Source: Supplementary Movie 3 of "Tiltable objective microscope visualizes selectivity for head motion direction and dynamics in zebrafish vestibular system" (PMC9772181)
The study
The authors built a microscope whose objective lens and specimen tilt together, and used it to image calcium in hair cells and ganglion neurons of the balance system in living larval zebrafish (5 days old) during head tilt and vibration.

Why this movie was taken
It records hair cells of the utricle, an otolith organ, during slow static tilt. Larvae Tg(myo6b:jGCaMP7f; myo6b:tdTomato) express a green calcium sensor and a red reference protein in hair cells. One optical slice was imaged from the ventral side at 10 frames/s; images were counter-rotated to cancel stage rotation. Grey level is the change in green-to-red ratio, ΔR/R0, from -50 to 200% (brighter means higher calcium), relative to before tilt; average of 5 trials. Two clips follow each other at ×4 speed: pitch axis (nose down +90°, tail down -90°), then roll axis (lateral down +90°, medial down -90°). The trace above shows tilt angle over about 45 s per clip. No scale bar is visible in the two frames checked.

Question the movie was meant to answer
Does hair cell calcium change during tilt in each direction, and if so, when and where?

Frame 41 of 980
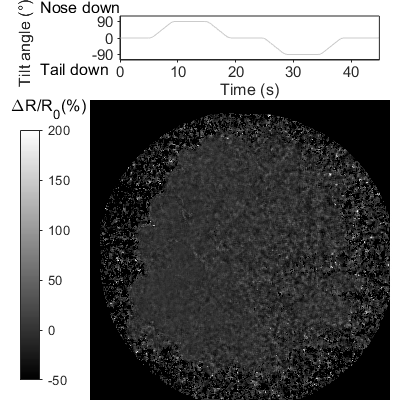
The utricle is at rest here, with its hair cells near their pre-tilt calcium level. It is an inner-ear patch of hair cells and supporting cells beneath a dense otolith. When the head tilts, gravity makes the otolith shear the hair bundles. Deflection toward a bundle's tall edge opens mechanotransduction channels, and the cell depolarizes; the opposite deflection closes them. Depolarization opens voltage-gated calcium channels (mainly Cav1.3 in zebrafish hair cells) that drive glutamate release onto vestibular ganglion neurons. jGCaMP7f should therefore report calcium entering through both routes, while tdTomato corrects for shifts in focus or brightness.

Because bundles point in different directions across the utricle, each tilt should excite some cells and relax others. The experiment asks which cells respond to nose-down, tail-down and, later, sideways tilt, and whether calcium stays raised while the tilt is held.

The animal is still level, at time zero on the tilt trace and about 5 s before the nose-down ramp. ΔR/R0 is close to zero across the tissue, with no cell or patch standing out. Zero means unchanged, not calcium-free: hair cells typically have some channels open at rest. The speckled periphery probably holds too little reporter for a reliable ratio, so it is not evidence of active cells.

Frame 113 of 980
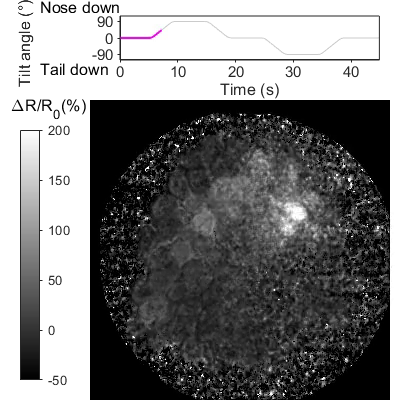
A subset of utricular hair cells is now excited by nose-down tilt. Gravity probably pulls the otolith toward the nose, so bundles with their tall edges facing that way open their transduction channels. The resulting depolarization should also recruit voltage-gated calcium channels.

Calcium stays flat while the animal is level and for roughly the first 10° of the ramp. The most responsive cluster is then about 30% above baseline near 20°, about 75% near 30° and about 170% by roughly 45°, just over a second later. Several nearby cells rise more modestly, to about 50-75%, and much of the macula stays near baseline. This selectivity argues against a global artefact, though faint cell outlines may partly reflect a slight focus shift. The quiet cells may have bundles oriented otherwise or higher thresholds. Small shear can explain only the earliest part of the delay, since shear is already about a third of its maximum at 20° and two-thirds at 40°; sensor lag and nonlinearity probably shape the rest. Whether calcium stays up needs the hold.

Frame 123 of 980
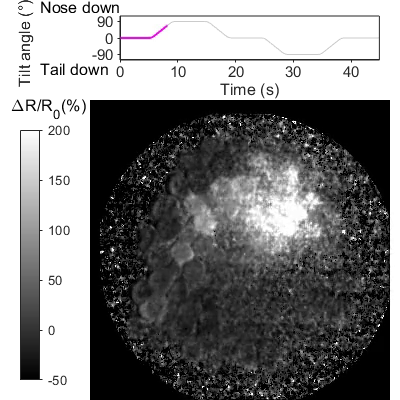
The excited group of hair cells is growing as nose-down tilt increases from about 45° to nearly 70°. Within about a second, the first cluster widens into a patch at or above the 200% display limit, so its true peak is hidden. Cells beside it rise more modestly, some to around 100%, while a large part of the macula stays near baseline.

Gravity's shearing pull scales with the sine of tilt, so it grows only about a third over this interval. The larger calcium gain probably reflects calcium accumulation, voltage-gated channel recruitment and the sensor's steep, lagging response. Different thresholds or bundle coupling to the otolith could make neighbours join later. Cell-to-cell spread is less likely, since mature hair cells generally lack gap junctions, though out-of-focus light may blur the patch.

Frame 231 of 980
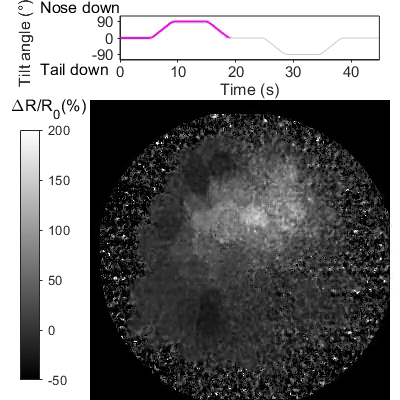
Nose-down-sensitive hair cells keep calcium high through the roughly 6 s hold, then lose most of the rise as the head returns to level. The active patch expands until about 2 s into the hold and shrinks only modestly by its end, so these cells signal sustained gravity, not just movement. The mild decline may reflect transduction adaptation or calcium channel inactivation, although clipping at 200% hides its true size.

Around 45° on the way back, more cells remain strongly active than at a similar angle on the way down. On reaching level, much of the patch still sits around 50-100%, with one brighter spot. Falling shear should let channels close, while pumps and buffers clear calcium more slowly and sensor unbinding adds lag.

Two other groups of cells, one toward each end of the macula with the active patch between them, sink slowly below baseline. The dip deepens through the hold, to about 15-30% below the starting level, possibly because oppositely oriented bundles closed resting channels and pumps then drew calcium down. Their incomplete recovery at level leaves slow recovery, bleaching or displacement possible. Cell outlines fade at level, supporting the earlier suspicion of a tilt-related focus shift.

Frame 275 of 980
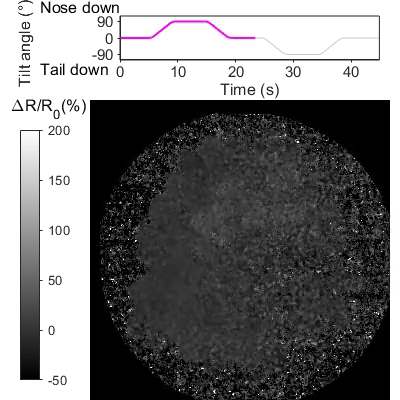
The nose-down-excited hair cells are clearing their remaining calcium while the head stays level. The patch fades gradually over about 4 s and is within about 20% of baseline by about 23 s, shortly before the tail-down ramp. Its brightest spot loses roughly half its signal in the first 1-2 s, then fades more slowly. With no gravitational shear left, transduction and voltage-gated channels have probably closed enough for membrane pumps, buffers and mitochondria to bring calcium down. jGCaMP7f unbinding usually takes well under a second after brief signals, so it probably explains only part of this tail. In zebrafish lateral-line hair cells, cytosolic calcium signals can also take seconds to settle after a 2 s stimulus [PMC6879205]. Slow otolith or bundle recoil could also contribute.

The patch does not dip below its starting level, so no after-tilt inhibition is apparent. The dips in the two other groups also fill in, mostly over about 3-4 s, which argues against lasting bleaching or displacement and fits resting channels reopening in oppositely oriented cells, though slow tissue settling remains possible. The macula is therefore nearly reset for testing tail-down tilt.

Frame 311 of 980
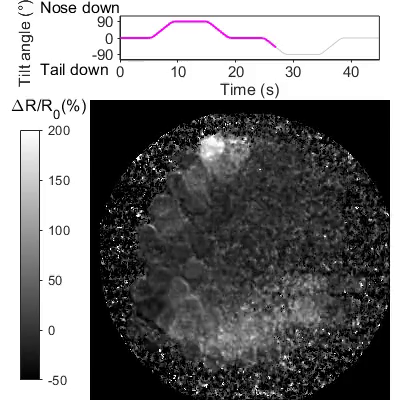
Tail-down tilt is now exciting a different set of utricular hair cells, so direction is encoded by which cells respond. Calcium stays near baseline at level and as the ramp begins. A small marginal cluster rises faintly near 20°, then climbs steeply to about 150-175% by just over 50°. A broader band near the opposite margin joins around 30-35° and reaches roughly 30-95%. Both groups lie where calcium sank during nose-down tilt, so many of the same cells probably lost calcium for one direction and gain it for the other. Reversed otolith shear is probably opening transduction channels in bundles whose tall edges face the tail. Two separated groups also fit electron microscopy of the larval zebrafish utricle, where inferred tuning runs from rostral to caudal tilt on each side of the line where bundle direction reverses [PMC9420129].

The area where the last nose-down signal lingered stays near baseline, or slightly below it in places, as expected if opposite shear closes its resting channels. Some cells along the lobed margin rise modestly, while others dip. Their crescent-shaped rims suggest slight displacement too, so small changes there are uncertain, but displacement cannot easily explain the strong, growing responses.

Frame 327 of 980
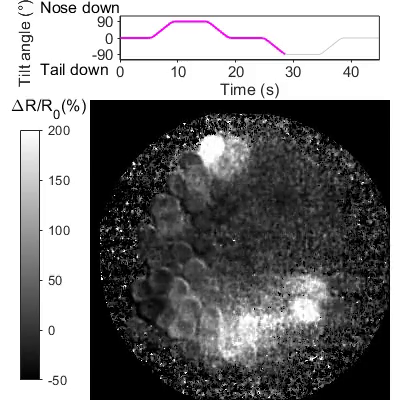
The tail-down-sensitive hair cells are recruited more strongly as tilt increases from just over 50° to nearly 90°. The first marginal cluster reaches the 200% display limit early in this interval, and the cells beside it climb to roughly 120%. The broader band at the opposite margin lags, then catches up: over about 1.5 s it goes from roughly 30-95% to about 140-150% along much of its length and close to the limit in one compact, probably cell-sized spot.

Gravitational shear grows only about 25% here, so the larger gain again suggests calcium accumulation, voltage-gated channel recruitment and sensor nonlinearity. The staggered recruitment could reflect different thresholds, bundle stiffness or orientations not quite aligned with pitch.

The nose-down territory stays at or slightly below baseline, and a small rounded area beside the compact spot remains dark, so excitation is spatially selective. Cells along the lobed margin change little, with rims that still suggest displacement. The coming hold will test whether this response is sustained.

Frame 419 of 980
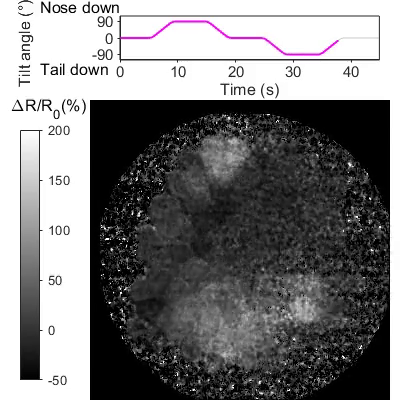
Tail-down-sensitive hair cells also signal sustained gravity: they keep calcium high through the roughly 6 s hold, then lose much of it as the head nears level. The marginal cluster and opposite band are strongest early in the hold and weaken only modestly by its end, again suggesting mild adaptation or calcium channel inactivation, with clipping hiding the peaks.

Around 50° on the way back, the band is still brighter than near that angle on the way down. At about 10-15° it retains roughly 50-100%, with the compact spot slightly higher, so calcium again lags falling shear, as expected from slow clearance. The first-recruited cells fade to match their initially weaker neighbours, so they probably close channels or clear calcium faster.

The central nose-down territory stays near or slightly below baseline, with no rebound yet. Crescent-shaped rims along the lobed margin fade near level, supporting displacement; the diffuse signal now extending beside the band may partly reflect this shift.

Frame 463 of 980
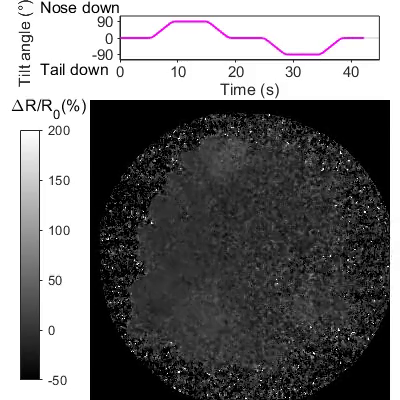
The tail-down-sensitive hair cells are clearing their calcium after the return to level, and the utricle is almost reset about 3-4 s later. The band falls fastest: its compact spot loses about half its signal within the first second, as the last few degrees of tilt disappear, and the band is close to baseline about 2-3 s after level. The marginal cluster fades more gradually and still holds roughly 15-25%. Channel closure probably ends calcium entry in both groups, so the difference may reflect their buffering, pump capacity or total calcium load, or slower bundle recoil in the cluster. Within the cluster, the first-recruited cells and their neighbours now fade nearly in step, so the faster loss in the first-recruited cells was confined to the return ramp.

The slightly dark zone beside the cluster fills in over about 2-3 s, without overshoot, consistent with resting channels reopening in oppositely oriented cells. The nose-down territory shows no rebound. Outlines along the lobed margin vanish, so displacement there was reversible.

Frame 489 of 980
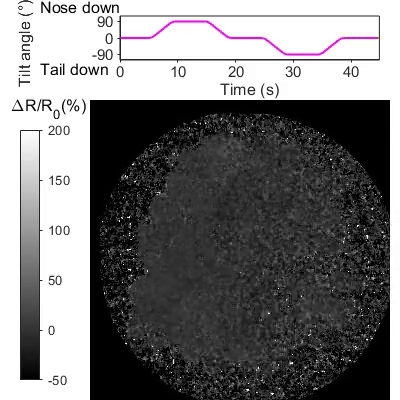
The utricle has almost returned to its resting state, about 6 s after the head came level. The marginal tail-down cluster keeps clearing calcium slowly, from roughly 15-25% to about 10% above baseline over about 2.5 s, while the opposite band is already close to baseline and simply settles. With no net gravitational shear, this slow tail probably reflects calcium extrusion and release from buffers or mitochondria, since sensor unbinding alone should be faster; a little residual bundle deflection remains possible.

No cell group rebounds, and the nose-down territory stays near its starting level. No spontaneous activity stands out either, but averaging five trials would dilute unsynchronized firing, so this does not rule it out. Because both responsive groups and the cells that dipped end close to where they began, the pitch responses were reversible, with little sign of lasting bleaching or displacement. Together, the pitch tilts show separate groups of hair cells reporting each direction for as long as tilt is held. Roll tilt should test whether other cells, or some of these same ones, respond along the sideways axis.

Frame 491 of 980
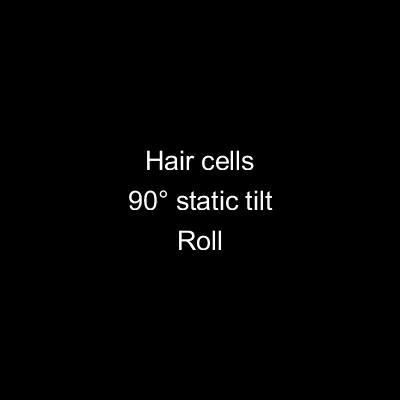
No hair cell activity can be read here, because the pitch recording has ended and a title card introduces the 90° static roll clip. The last view of the utricle showed nearly all its cells close to their pre-tilt calcium level.

Roll turns gravity's shear from the nose-tail axis to the side-to-side axis, so it should engage a different mix of bundles. In other work on the larval zebrafish utricle, bundle direction reverses across a line near the lateral edge [PMC9420129], so lateral-down and medial-down tilt should favour opposite sides of it. Cells with diagonally oriented bundles could respond to both pitch and roll. The roll clip probably has its own pre-tilt baseline, so the location and timing of responses will compare more safely than their size.

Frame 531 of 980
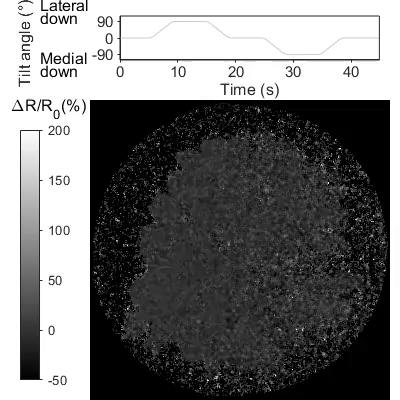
The utricle is at rest again at the start of the roll recording, with the head still level about 5 s before the lateral-down ramp. No hair cell or patch stands out from ΔR/R0 near zero. The territories that responded to nose-down and tail-down tilt look no different from their neighbours. This flatness is partly built in, because each cell is compared with its own pre-tilt level. A cell with steady resting calcium entry through partly open transduction channels would still read zero, as would one with stable calcium left from an earlier trial.

The ratio is smoother near the lobed margin and grainier across the opposite half of the macula, probably because reporter signal there is weaker in this slice, so small responses will be harder to trust. As lateral-down shear builds, the test is whether new cells respond, or whether some pitch-sensitive cells respond again, as diagonally oriented bundles should.

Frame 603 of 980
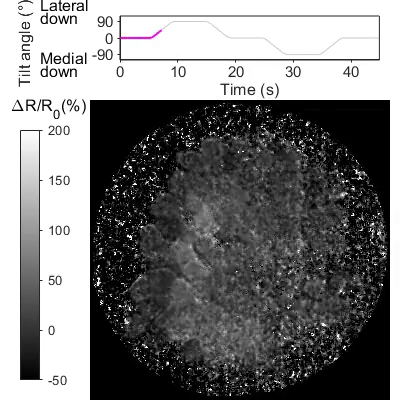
Lateral-down roll is exciting a broad population of utricular hair cells, probably by opening transduction channels in bundles whose tall edges face laterally. Calcium stays flat while the head is level and barely changes by roughly 10-15°, then rises within about a second as tilt reaches around 45°. Cells in a long band just inside the lobed margin lead, with several patches at about 45-70% ΔR/R0, while a more diffuse rise of about 30-50% extends along the macula from the band's far end and the central macula has reached only about 20-30%. The spread of activity suggests that many bundles share this sideways sensitivity.

Cells along the lobed margin stay near or slightly below baseline, with an abrupt boundary against the excited band. This boundary may be the reversal line, with medially facing bundles on its marginal side, so medial-down tilt should excite those cells. Crescent-shaped rims suggest some displacement too, so their small dips remain uncertain, as does the grainy region opposite, where noise increased once rotation began.

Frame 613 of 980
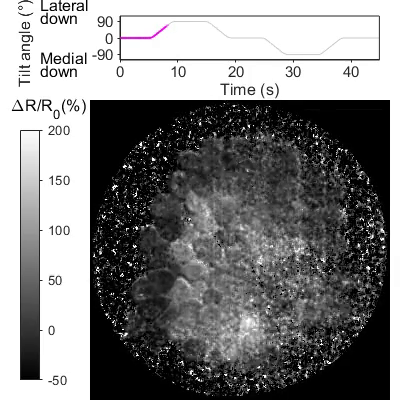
Lateral-down roll is recruiting more hair cells and driving those already active harder as tilt goes from about 45° to about 70°. The band inside the lobed margin, which led, climbs only modestly to around 80-110% ΔR/R0. A patch beyond its far end overtakes it within about a second, its compact core going from roughly 50% to over 150%. The central macula follows, reaching about 60-80%; although grainy, its rise is steady and therefore probably real. Shear grows only about a third, so calcium accumulation, voltage-gated channels and sensor nonlinearity probably amplify the response again, with thresholds or bundle alignment setting the order.

Selectivity persists: the macula's far end stays close to baseline, and a few rounded, cell-sized areas within the active field remain dimmer. Some lobed-margin cells dip slightly further, strengthening the case that resting channels close in medially facing bundles, though their bright rims still suggest displacement.

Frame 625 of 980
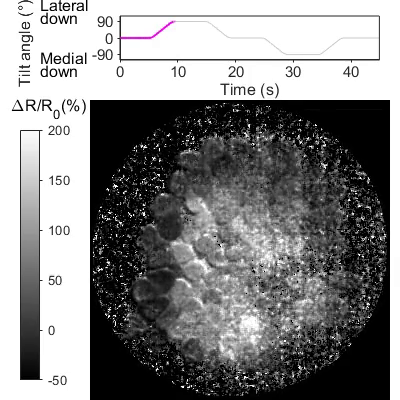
Lateral-down-sensitive hair cells keep gaining calcium as tilt goes from about 70° to the start of the 90° hold, although gravity's shear grows only about 5%. This mismatch strengthens the view that the late rise mainly reflects calcium accumulating through channels already open, plus sensor lag and nonlinearity, although slow otolith movement could contribute.

The centre of the compact core comes close to the 200% display limit, about 190%, in under a second, and the limit partly hides its later course. The central macula climbs more steadily to about 100-130%, higher in places, and a weaker area toward the margin opposite the lobed edge reaches about 85%, with spots near 120%, so the recruited field now spans much of the macula's width.

The macula's far end stays much quieter, and lobed-margin cells remain near or below baseline, as expected for bundles facing medially. A few dim cells persist among bright neighbours, perhaps because they are oriented differently, respond more slowly or have shifted in the slice. Sharper rims around many cells suggest more displacement, but it cannot easily explain the broad rise. The hold will test persistence.

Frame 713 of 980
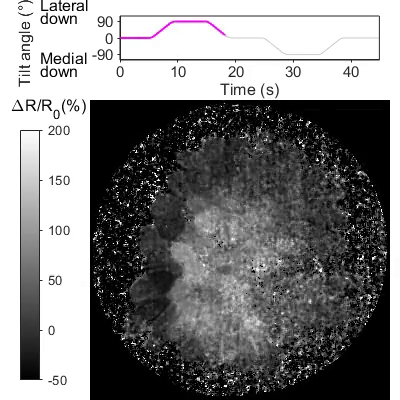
Lateral-down-sensitive hair cells also hold calcium high through the roughly 6 s tilt, so they report sustained sideways gravity. The central macula and the weaker area near the margin opposite the lobed edge keep gaining for another 2-3 s, then ease slightly. The compact core eases only slightly too, though its brightest part lies close enough to the display limit that some adaptation could be hidden.

Around 50° on the way back, the field is still far brighter than at a similar angle on the way down, again fitting slow clearance. By about 15°, falling shear has probably closed many channels. The core drops to roughly 105-125%, the area opposite the lobed edge falls to perhaps 30-60%, and the first-recruited band keeps about 85-105%. Most of the dim cells in the active field now blend with their neighbours, which fits displacement or slower responses.

Several lobed-margin cells remain below baseline although their rims have faded, which favours a real calcium decrease from closed resting channels over displacement alone.

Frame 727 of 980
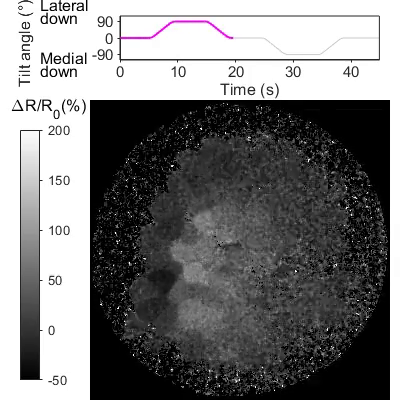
Lateral-down-sensitive hair cells are clearing calcium as the last 15° of tilt disappears and the head settles level. Over about 1.4 s the central macula drops from roughly 75-95% to about 30-40%, and the weaker area opposite the lobed edge nears baseline. The first-recruited band falls least, and several roughly cell-sized patches in it still hold about 60-70%. Because much of this band peaked no higher than the central macula, a larger calcium load is unlikely to explain its persistence. Lower thresholds could have kept its channels open at the smallest angles, but while the head is level stronger buffering, slower extrusion or slow bundle recoil would have to prolong the tail.

At the lobed margin, one group of dark cells has largely recovered while others beside the band remain about 25% below baseline. With no net shear, their resting channels are probably reopening, and calcium takes time to refill. Grain also drops outside the tissue as rotation stops, so that quieting is not biological.

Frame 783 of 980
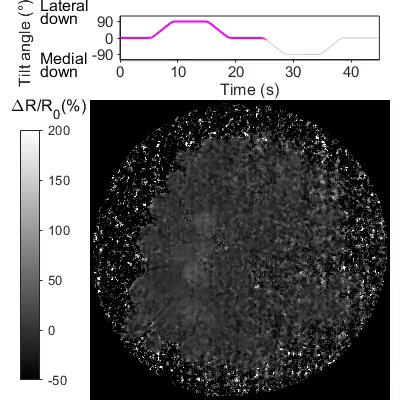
Lateral-down-sensitive hair cells clear most of their remaining calcium while the head stays level, each at its own pace. The central macula settles near baseline within about 2-3 s, halving in about 1.4 s, whereas the first-recruited band breaks up into a few rounded, probably single cells that fade over 5 s or more. Two neighbours in the band start at a similar 70-80% on reaching level, yet one halves in about 2.4 s and the other in about 3.7 s, leaving them at about 15% and 30% by 24 s. As the medial-down ramp begins, the slower cell still holds about 25%. Because they share the same head position, the difference probably lies in each cell's buffering, pumps or mitochondria, or in slow bundle recoil.

The last dark lobed-margin cells refill more slowly than their neighbours: they are only about half recovered after 4-5 s at level and approach baseline just as the medial-down ramp begins. The decrease was therefore largely reversible, as expected if their resting channels reopened. At only about 10° of tilt they show no clear excitation yet, and the returning grain reflects rotation.

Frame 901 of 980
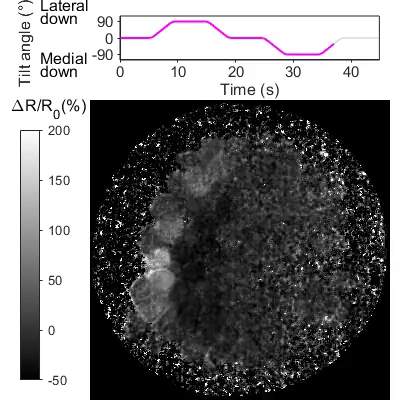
Medial-down roll now excites the lobed-margin cells that fell silent during lateral-down tilt, while the band that led the lateral-down response drops below baseline. This swap supports a reversal line between them, across which bundles face each other. Electron microscopy of the larval zebrafish utricle puts the reversal line toward the lateral edge [PMC9420129], so this narrow lobed margin is probably lateral. In mouse the transcription factor Emx2 marks the lateral side and sets its bundle direction, and zebrafish mutants suggest the same role [PMC5388538].

Several margin cells reach about 30-50% by roughly 50°, rise to about 45-125% as the hold begins, and stay high for about 6 s, so they too report sustained gravity. Displacement probably exaggerates their brightest rims, yet cell interiors still hold roughly 30-110% as the rims fade near 35° on the return. Weaker neighbours may differ in alignment or threshold.

The band loses its leftover calcium, then sinks slowly through the ramp and hold to about 25-30% below baseline and remains dark, probably because shear closes its resting channels. The central macula, strongly excited by lateral-down tilt, dips only about 10%, perhaps because its resting entry is lower or noise hides it.

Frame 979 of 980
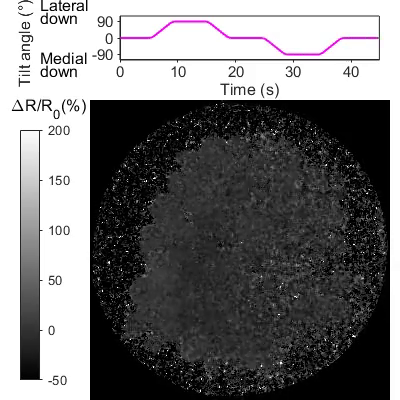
The medial-down-sensitive hair cells clear their calcium as the head levels, while the silenced band beside them refills, so both sides of the presumed reversal line move back toward rest. Margin cells fall steadily through the last 35° of tilt. About 1 s after level, two adjoining cells or small groups still hold roughly 35-40% ΔR/R0, whereas a larger neighbour, whose rim has vanished, is already near 10%. The slow ones reach within about 10% of baseline some 5-6 s after level. Slow otolith recoil alone should affect close neighbours similarly, so differences in calcium buffering, extrusion or bundle mechanics probably contribute.

The band refills slowly and without overshoot, from about 25-30% to about 10% below baseline by the end, some 6 s after level, as expected if its resting channels reopen and calcium gradually accumulates.

Across the movie, calcium changes with every tilt direction, in distinct though possibly overlapping groups, persists through each hold and then largely reverses. Ganglion neurons could therefore read direction from which hair cells are active, and sustained tilt from how long they stay active.

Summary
Tilt lets gravity pull the utricle's otolith sideways, bending hair bundles. Bundles bent toward their tall edge probably open transduction channels. Depolarization then opens voltage-gated calcium channels, and jGCaMP7f reports the total. Opposite bending closes channels open at rest.

In the pitch clip, nose-down tilt (ramp 5-9 s, hold to 15 s) raised calcium in one patch to the 200% display limit, while groups toward both ends of the macula dipped. The patch was within about 20% of baseline by 23 s. Tail-down tilt (ramp from 25 s, hold about 29-35 s) raised a marginal cluster and a band near the opposite margin, largely where calcium had dipped. Both were nearly at rest by 45 s.

In the roll clip, with the same timing, lateral-down tilt excited about half of the macula, while some lobed-margin cells dipped. Medial-down tilt reversed this: margin cells rose and the adjoining band fell below baseline. All groups stayed active through the holds, then recovered over seconds, leaving the utricle within about 10% of its starting state.

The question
Yes: calcium changed during tilt in all four directions. Increases became clear during each ramp, often by about 20-45°, lasted through the roughly 6 s hold and outlasted the return by seconds. Nose-down (frames 113-231) excited a patch between those two ends; tail-down (311-419), a marginal cluster and the opposite band; lateral-down (603-713), a broad field; medial-down (901), the lobed margin, probably the lateral edge. Opposite directions excited non-overlapping areas. Frames 275, 489 and 979 show recovery.

The movie answers when and where clearly within this one slice. It answers only partly about size, adaptation and single cells, because of clipping, noise, tissue displacement and trial averaging. Bundle orientations and neuronal output were not imaged here, though the companion single-trial ganglion movie shows separate nose-down and tail-down responses.

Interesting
1. Adjoining lateral-down cells began at a similar 70-80% on reaching level, but one halved in about 2.4 s and the other in about 3.7 s, leaving about 15% and 30% at 24 s. Calcium handling may differ with maturity or synapse number. Difference: moderately sure; cause: unsure. Single-trial imaging, pump or mitochondrial block, and later synapse labelling could test this.

2. The band beside the lobed margin fell about 25-30% below baseline during medial-down tilt and was still about 10% below 6 s after level. Steady resting calcium entry may let these cells signal both directions, as half of the hair cells in a lateral-line study did through glutamate release [PMC6325263]. Fairly sure of the dip, less of the mechanism. A transduction blocker should lower resting calcium and abolish the dip; imaging glutamate release would test signalling.

3. Pitch and roll territories overlap: about 60% of the nose-down area and 75% of the tail-down area also rose above 60% during lateral-down tilt. This suggests diagonally oriented bundles, as inferred tuning varies smoothly along the macula in electron microscopy [PMC9420129]. Moderately sure of regional overlap; unsure that single cells respond to both. Tracking cells through tilts around intermediate axes, then staining their bundles with phalloidin, would test this.

